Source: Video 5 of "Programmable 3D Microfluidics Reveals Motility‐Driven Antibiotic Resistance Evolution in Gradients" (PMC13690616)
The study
The authors use a 3D microfluidic chip in which a migration channel joins a bacteria reservoir to an antibiotic reservoir. Opening the channel sets up a stable antibiotic gradient along it. They film bacteria at observation windows and can later retrieve cells for testing off the chip. Most of the work uses fluorescent E. coli.

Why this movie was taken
It extends the assay to another motile species, Serratia marcescens, under a 10MIC gentamicin gradient (antibiotic reservoir loaded at ten times the minimum inhibitory concentration). The cells carry no fluorescent label; imaging is bright-field with a 40x objective focused on the glass, field about 195 µm wide, single panel. Scale bar 50 µm. The methods describe bursts of 120 frames, 0.11 s apart, repeated over 18 h. The printed clock (h:min:s) runs from 07:00:00 to 10:00:13, so the 480 frames are probably four bursts joined, with jumps in between. The exact window and the gradient direction in the frame are not stated.

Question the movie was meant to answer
How do S. marcescens cells move in the gentamicin gradient, and how does the number of cells at the observation window change, if at all, over these hours?

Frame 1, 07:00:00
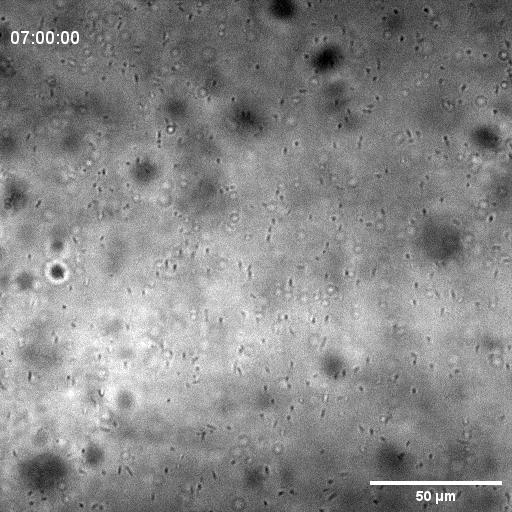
Serratia marcescens is a rod-shaped bacterium that swims with rotating flagella, driven by the proton motive force across its inner membrane. In other work, cells of this kind alternate straight runs with tumbles that reorient them, and chemoreceptors bias the pattern by extending favourable runs. Here the cells occupy a channel between a bacteria reservoir and a gentamicin reservoir. Gentamicin binds the 30S ribosomal subunit and causes mistranslation. Its uptake also depends on the proton motive force, at least in its first phase (PMC9973319), so the energy that powers swimming also helps the drug enter. The experiment asks whether cells keep swimming and keep arriving, or stop, die or withdraw. The local dose is unknown; 10MIC applies only to the source reservoir.

At seven hours, the bacteria have already populated this window: roughly 300 short, separate rods about 2 µm long are scattered throughout, with no dense colony or evident long filaments. Some are sharp near the glass while others appear as blurred rings, so the population probably extends into the fluid above. A few rods lie end to end, possibly recent divisions or chance neighbours. Many look stretched along one axis across the whole window, which may come from the optics rather than from how the cells lie. One still frame cannot show which cells are motile or even alive.

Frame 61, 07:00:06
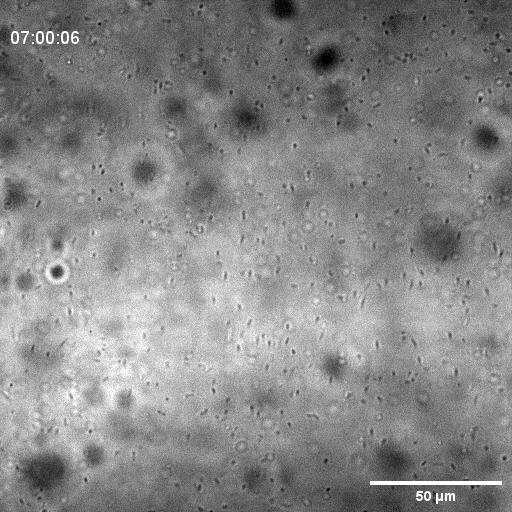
The *S. marcescens* cells near the glass are swimming. Followed frame by frame, a tenth of a second apart, many trace smooth, arc-shaped runs at roughly 7 to 20 µm/s, in all directions. Most arcs bend the same way, counterclockwise as displayed, by about 50° per second. In other work, flagellated bacteria circle with a fixed handedness near a solid wall because body and flagellar bundle counter-rotate (PMC4438609), so this bias points to flagellar propulsion along the glass. Thermal jostling would move a rod this size only a micrometre or so per second, and flow would carry neighbours the same way.

Their flagellar motors therefore still have a proton motive force, so the gentamicin reaching these cells by seven hours has not abolished it. Other rods move slowly, and about twenty, including one toward the left edge, stay put or wobble in place, as attached cells would.

The number of cells stays level over these six seconds, so departures are balanced by arrivals, from alongside or from the fluid above. Runs go equally often in every direction, so no net migration up or down the gradient is evident.

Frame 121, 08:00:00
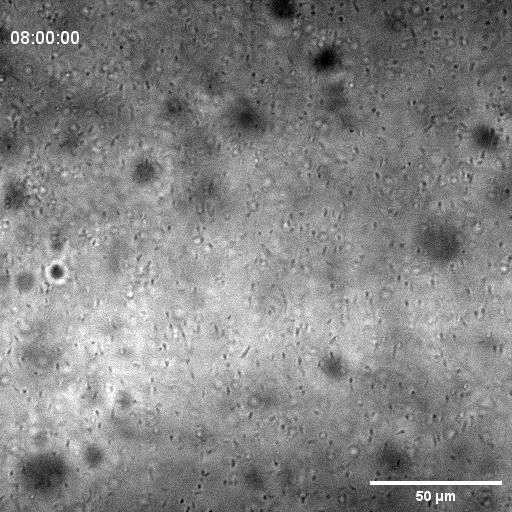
Over the hour-long gap in recording, the *S. marcescens* population at this window has nearly doubled: recognisable cells rise from about 310 to about 580. In the remaining seconds of the first burst the cells kept reshuffling with no clear change in number. By eight hours, short rods and blurred, ring-like cells crowd much of the field, including areas that were sparse before. The sharpest rods near the glass increase only a little, while the fainter, blurred cells more than double, so much of the gain probably lies in the fluid above the glass. Fixed particles look equally sharp before and after the gap, so a focus change does not explain the crowding.

Swimmers arriving from the bacteria reservoir could account for the rise, as could division within the channel, since an hour allows one or more doublings in good conditions. The gap hides which occurred. Either way, gentamicin has not cleared the cells here or driven them away. Most rods remain short, with no widespread filamentation. This first frame of the new burst cannot show whether they still swim.

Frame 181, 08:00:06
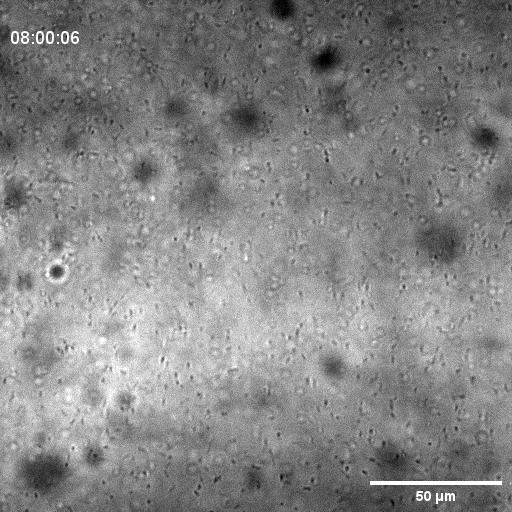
The *S. marcescens* cells at eight hours are still swimming, which the single opening frame of this burst could not show. Frame by frame, many cells near the glass again make arc-shaped runs at roughly 7 to 20 µm/s. Most arcs still bend counterclockwise as displayed, though less uniformly than at seven hours. Almost no rods can be matched from one second to the next, and sharp and blurred cells alike are replaced, so the movement involves cells both near the glass and in the fluid above.

Runs point equally in all directions and average out to no measurable drift, so flow or net migration along the gradient contributes little here. Many cells look stretched along one axis, but cells travelling across that axis look stretched the same way, so it is probably optical rather than a shared swimming direction.

The crowding persists throughout with no clear gain or loss, so the increase was not a momentary fluctuation. Swimming implies that many cells remain energised, but not that they are growing: flagella already built can keep turning after gentamicin disrupts protein synthesis, while the proton motive force lasts. The local dose may also simply be low.

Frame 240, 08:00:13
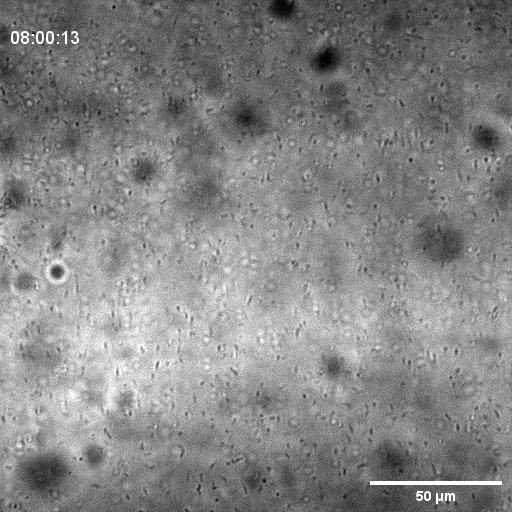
The *S. marcescens* population stays in the same busy steady state to the end of this burst: individuals are exchanged within about a second, yet the crowding does not clearly rise or fall. Seven seconds is far too short for division to matter, so continued movement through the window, both sideways and between the glass and the fluid above, must be keeping the number level.

Few cells are dropping out of this traffic. Only about twenty of nearly 600, including a small group below the centre, keep their place for several seconds, much as at seven hours, so no stationary layer is building on the glass yet. Cells that had lost motility would probably linger or settle there unless flow carried them off, and no flow is evident, so gentamicin has probably not immobilised a large fraction by eight hours. That says nothing about whether these cells can still divide. No net drift along the gradient is evident.

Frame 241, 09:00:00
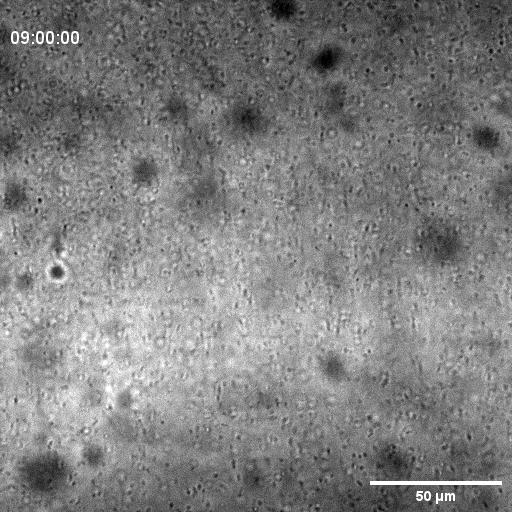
The *S. marcescens* population has become denser again over the second unrecorded hour, nearly doubling once more to roughly 1,100 recognisable cells. Fine, overlapping cell images now fill nearly the whole window, including the central gaps that still separated individual rods at eight hours. Sharp rods near the glass increase by about half, but most of the added cells look faint or ring-like, so the gain again seems to lie largely in the fluid above. Their overlap makes an exact count unreliable.

A second rise in a row makes a chance fluctuation less likely and suggests sustained accumulation, by continued arrival from the bacteria reservoir, division in the channel, or both. If division contributes, gentamicin here is probably still below the level that stops growth, but immigration alone could give the same picture. Many faint cells look like dots, but the sharp ones keep the same apparent length, a little under 2 µm, as before, so neither starvation-like shortening nor drug-induced elongation is visible. There is no sign of clearance or widespread filamentation, and motility cannot be judged from this opening frame.

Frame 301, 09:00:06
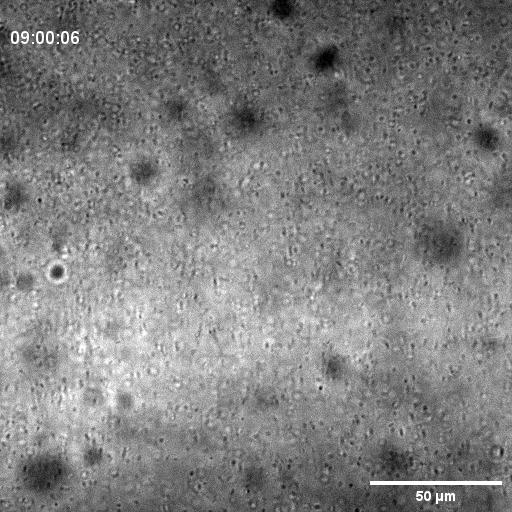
The denser *S. marcescens* population at nine hours is still on the move, so the cells added since eight hours are not mainly a build-up of immobilised ones. Sharp rods and faint, ring-like cells alike change place within a second. Runs near the glass still point in all directions and still bend slightly more often counterclockwise, so flagellar swimming remains the explanation and flow contributes little.

Long, fast runs are however scarcer than at eight hours, even allowing for the harder tracking in a crowd, and those that remain are slower, about 9 rather than 12 µm/s. Meanwhile about 35 dark specks, including one near the left edge, keep their position, up from about twenty at eight hours but still a few per cent of the cells.

Crowding does not clearly rise or fall over these six seconds, so the hourly gain is too slow to see within a burst. Nor do the cells form obvious packs or swirls. Sustained swimming suggests that many cells keep a proton motive force. A crowded population might lower local oxygen, which would slow swimming and also limit gentamicin's effect (in *E. coli*, gentamicin's MIC is four times higher without oxygen, PMC9973319), but that is a guess here; a low local dose would explain survival equally well.

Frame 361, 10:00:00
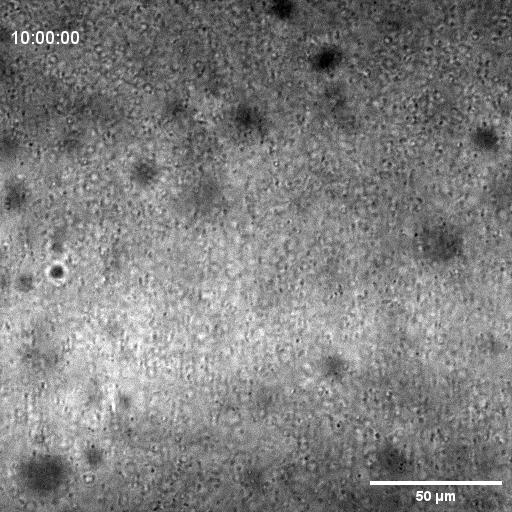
The *S. marcescens* population has grown denser at this window over a third unrecorded hour. For the rest of the nine-hour burst, cells kept changing places within about a second without a clear change in number. By ten hours, a finer, more continuous grain of overlapping cells fills the field, about a third more than at nine hours, with fewer rods standing out singly, so the further gain again seems to lie mainly in the fluid above the glass. In proportion the step is smaller than the two earlier near-doublings. Growth or arrival may be slowing, perhaps as nutrients run down, although heavy overlap could hide some added cells.

The dark speck near the left edge that held still at nine hours is no longer evident at that spot, so it may have been only temporarily attached.

There is no sign of clearance or widespread filamentation. However, gentamicin-killed cells can stay intact, so crowding alone does not prove viability, and this opening frame cannot show motility.

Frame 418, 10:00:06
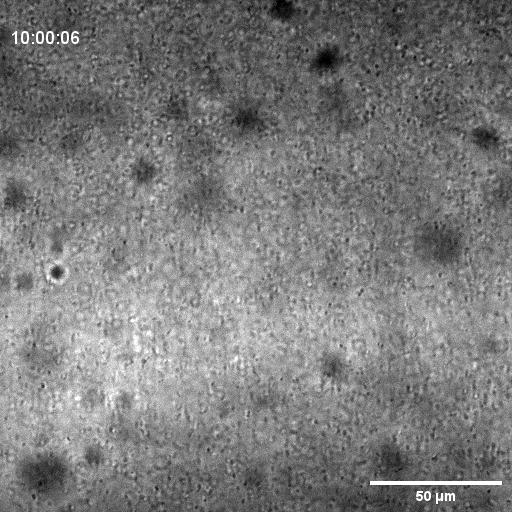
The *S. marcescens* cells at ten hours are still moving actively, so the crowding seen in this burst's opening frame is not a mat of settled cells. The pattern is replaced within a second, several times faster than thermal jostling of such rods should allow, and nearly all sharp cells are transient.

The movement has nonetheless slowed. The crowd now takes about one and a half times as long to rearrange as at nine hours. Long, fast runs near the glass are few, far fewer than crowding alone would hide, and their counterclockwise bend is no longer detectable. About fifty dark specks keep their place for seconds, including one near the lower left that wobbles like a tethered cell, more than at nine hours but still a small minority. Falling oxygen or nutrients, gentamicin sapping the proton motive force, or hindrance by neighbours could each slow swimmers; in other work, *E. coli* in a sealed chamber stops swimming once oxygen runs out (PMC6534614).

Crowding shows no clear change, and no net drift, packs or swirls appear. Gentamicin has therefore neither cleared this window nor halted movement by ten hours. Whether the cells can still divide would need testing off the chip.

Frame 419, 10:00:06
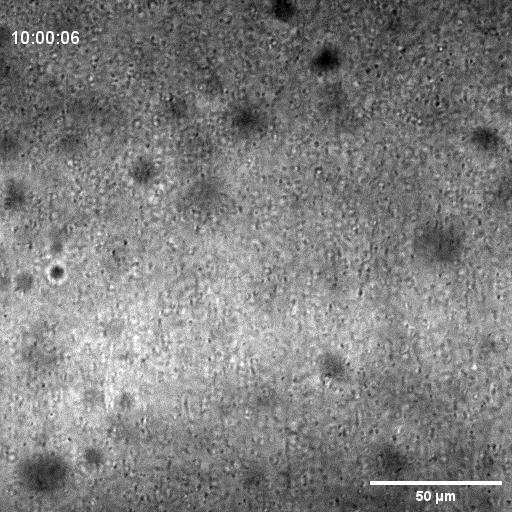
The *S. marcescens* cells at ten hours rearrange even over this single step of about a tenth of a second. Only about a third of the distinct dark cells are still within a micrometre of where they were; the rest have moved, tilted or shifted in depth too far to be matched. Thermal jostling should move a rod this size by only about a third of a micrometre in that time, so active movement is needed for much of this change, although the faintest cells are hard to match even when still. The cells show no common displacement, so flow does not explain it.

Some dark cells clearly hold position, including two near the lower left. Over so short a step, that can mean attached, slow or merely pausing cells. Crowding does not change, as expected over so short an interval. Many cells therefore probably still power their flagella despite any gentamicin reaching them.

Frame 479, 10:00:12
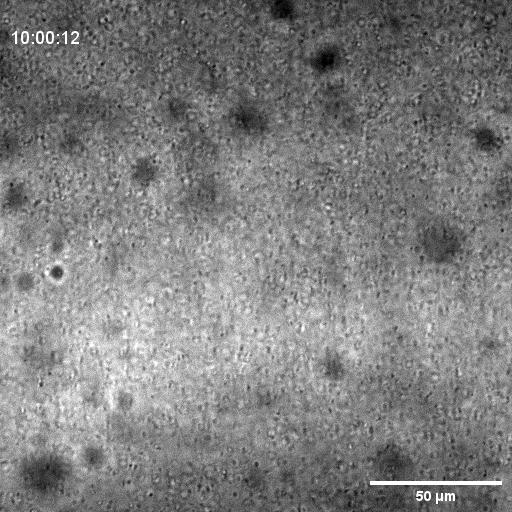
The *S. marcescens* population shows no visible change in its behaviour at the end of the movie: most cells keep exchanging within about a second, while crowding neither rises nor falls. Among them, about fifty dark specks keep their places for seconds, several for the whole burst, so a small attached or non-motile minority is present. It has grown from about twenty at seven and eight hours, but remains only a few per cent of the visible cells, and no continuous settled layer is forming. There is no common drift, and no packs or swirls.

Across the four bursts, the window therefore filled over hours while active movement continued in every burst, fast and arcing at seven and eight hours, slower by ten. Persistent movement alongside this build-up suggests many cells still have a proton motive force, and that gentamicin here is too low, or the cells too tolerant, to clear them by ten hours. The slowing could come from the drug, but crowding and shortage of oxygen or nutrients would do the same. Arrival and division cannot be separated, because the gain falls in the unrecorded gaps. Nor can the movie show migration along the gradient, or whether survivors are resistant.

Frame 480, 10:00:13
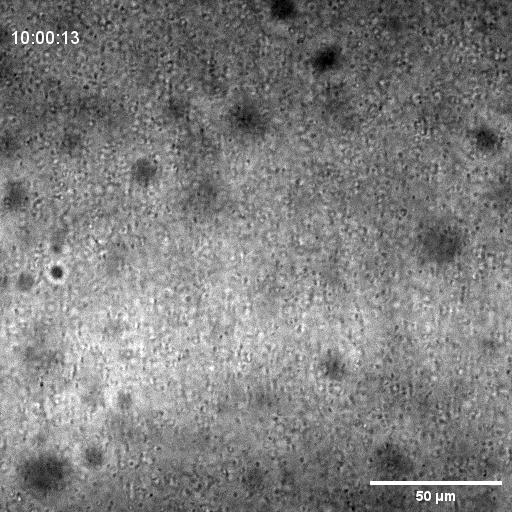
The *S. marcescens* population keeps its crowded, restless state through this last interval, which is a single step of about a tenth of a second although the clock ticks over a second. About a third of the distinct dark cells are still within a micrometre of their previous place and the rest cannot be matched, while overall crowding does not visibly change. Neighbours show no common displacement, so individual movement explains this better than uniform flow.

Two tiny dark specks, one near the lower left and one by the right edge, stay in place. The lower-left one has held its spot, with a small wobble, throughout this burst, which suits a cell tethered to the glass, although it could be debris.

Many cells are therefore probably still energised at this window's unknown gentamicin dose, but movement over so short a step says nothing about whether they can grow or have become resistant.

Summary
*Serratia marcescens* swims with flagella powered by the proton motive force, which also helps gentamicin enter the cell, where the drug causes ribosomes to mistranslate. A cell that stays energised can therefore keep swimming but remains open to the drug. At 07:00:00 about 300 separate short rods already occupied the window, and many swam along the glass in arcs at roughly 7 to 20 µm/s. The population nearly doubled by 08:00, nearly doubled again by 09:00, and rose by about a third more by 10:00. Most of the gain appeared as blurred or ring-like cells, so it probably lay in the fluid above the glass. Within each burst of about 13 seconds, individuals were exchanged but crowding stayed level. As the window filled, swimming slowed: long, fast runs were scarcer at nine hours and few at ten, although movement still exceeded thermal jostling. No clearance, widespread filamentation or continuous settled layer appeared. Arrival, division or both could have filled the window. The local gentamicin was probably too low, or the cells too tolerant, to clear them by ten hours.

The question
The movie answers this partly. The cell number rises about four- to fivefold in all: 07:00:00, 08:00:06, 09:00:06 and 10:00:06 show successive increases, the last smaller in proportion, with overlap making late counts approximate. Cells move actively in every burst. At seven and eight hours their runs point equally in all directions and mostly bend counterclockwise as displayed, as expected of flagellated cells near a wall, with no measurable drift; this fits the random migration named in the authors' caption. The caption also places successful migration at around nine hours, but cells already fill this window at seven, and nothing here marks an arrival. The movie does not show migration along the gradient, because its direction and the local dose are unknown and the increases fall in unrecorded gaps. Nor does it show chemotaxis, growth or resistance.

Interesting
1. Swimming slows as the window fills. By ten hours the crowd takes about one and a half times as long to rearrange as at nine, and long, fast runs are about five times scarcer than crowding alone would make them. Falling oxygen or nutrients, gentamicin, or hindrance by neighbours could be responsible. Confidence is moderate for the slowing, low for the cause. A drug-free channel filled to the same density, with an oxygen sensor, would separate these.

2. Runs near the glass share a handedness at seven and eight hours; the bias weakens at nine and is not detectable at ten. Slower, fewer or more interrupted runs could explain its loss, as could poorer tracking in the crowd. Confidence is high for the early bias, low for why it fades. Sparse fluorescent cells mixed into the crowd would show whether individuals still circle.

3. A small immobile minority grows on the glass, from about twenty specks at seven and eight hours to about 35 at nine and fifty at ten. One near the lower left wobbles in place throughout the ten-hour burst, like a tethered cell. This roughly follows the larger population, so it need not mean that more cells are failing; some specks could be debris. Confidence is moderate. Membrane-potential and viability dyes, with and without gentamicin, would show whether these cells are attached, drugged or dead.

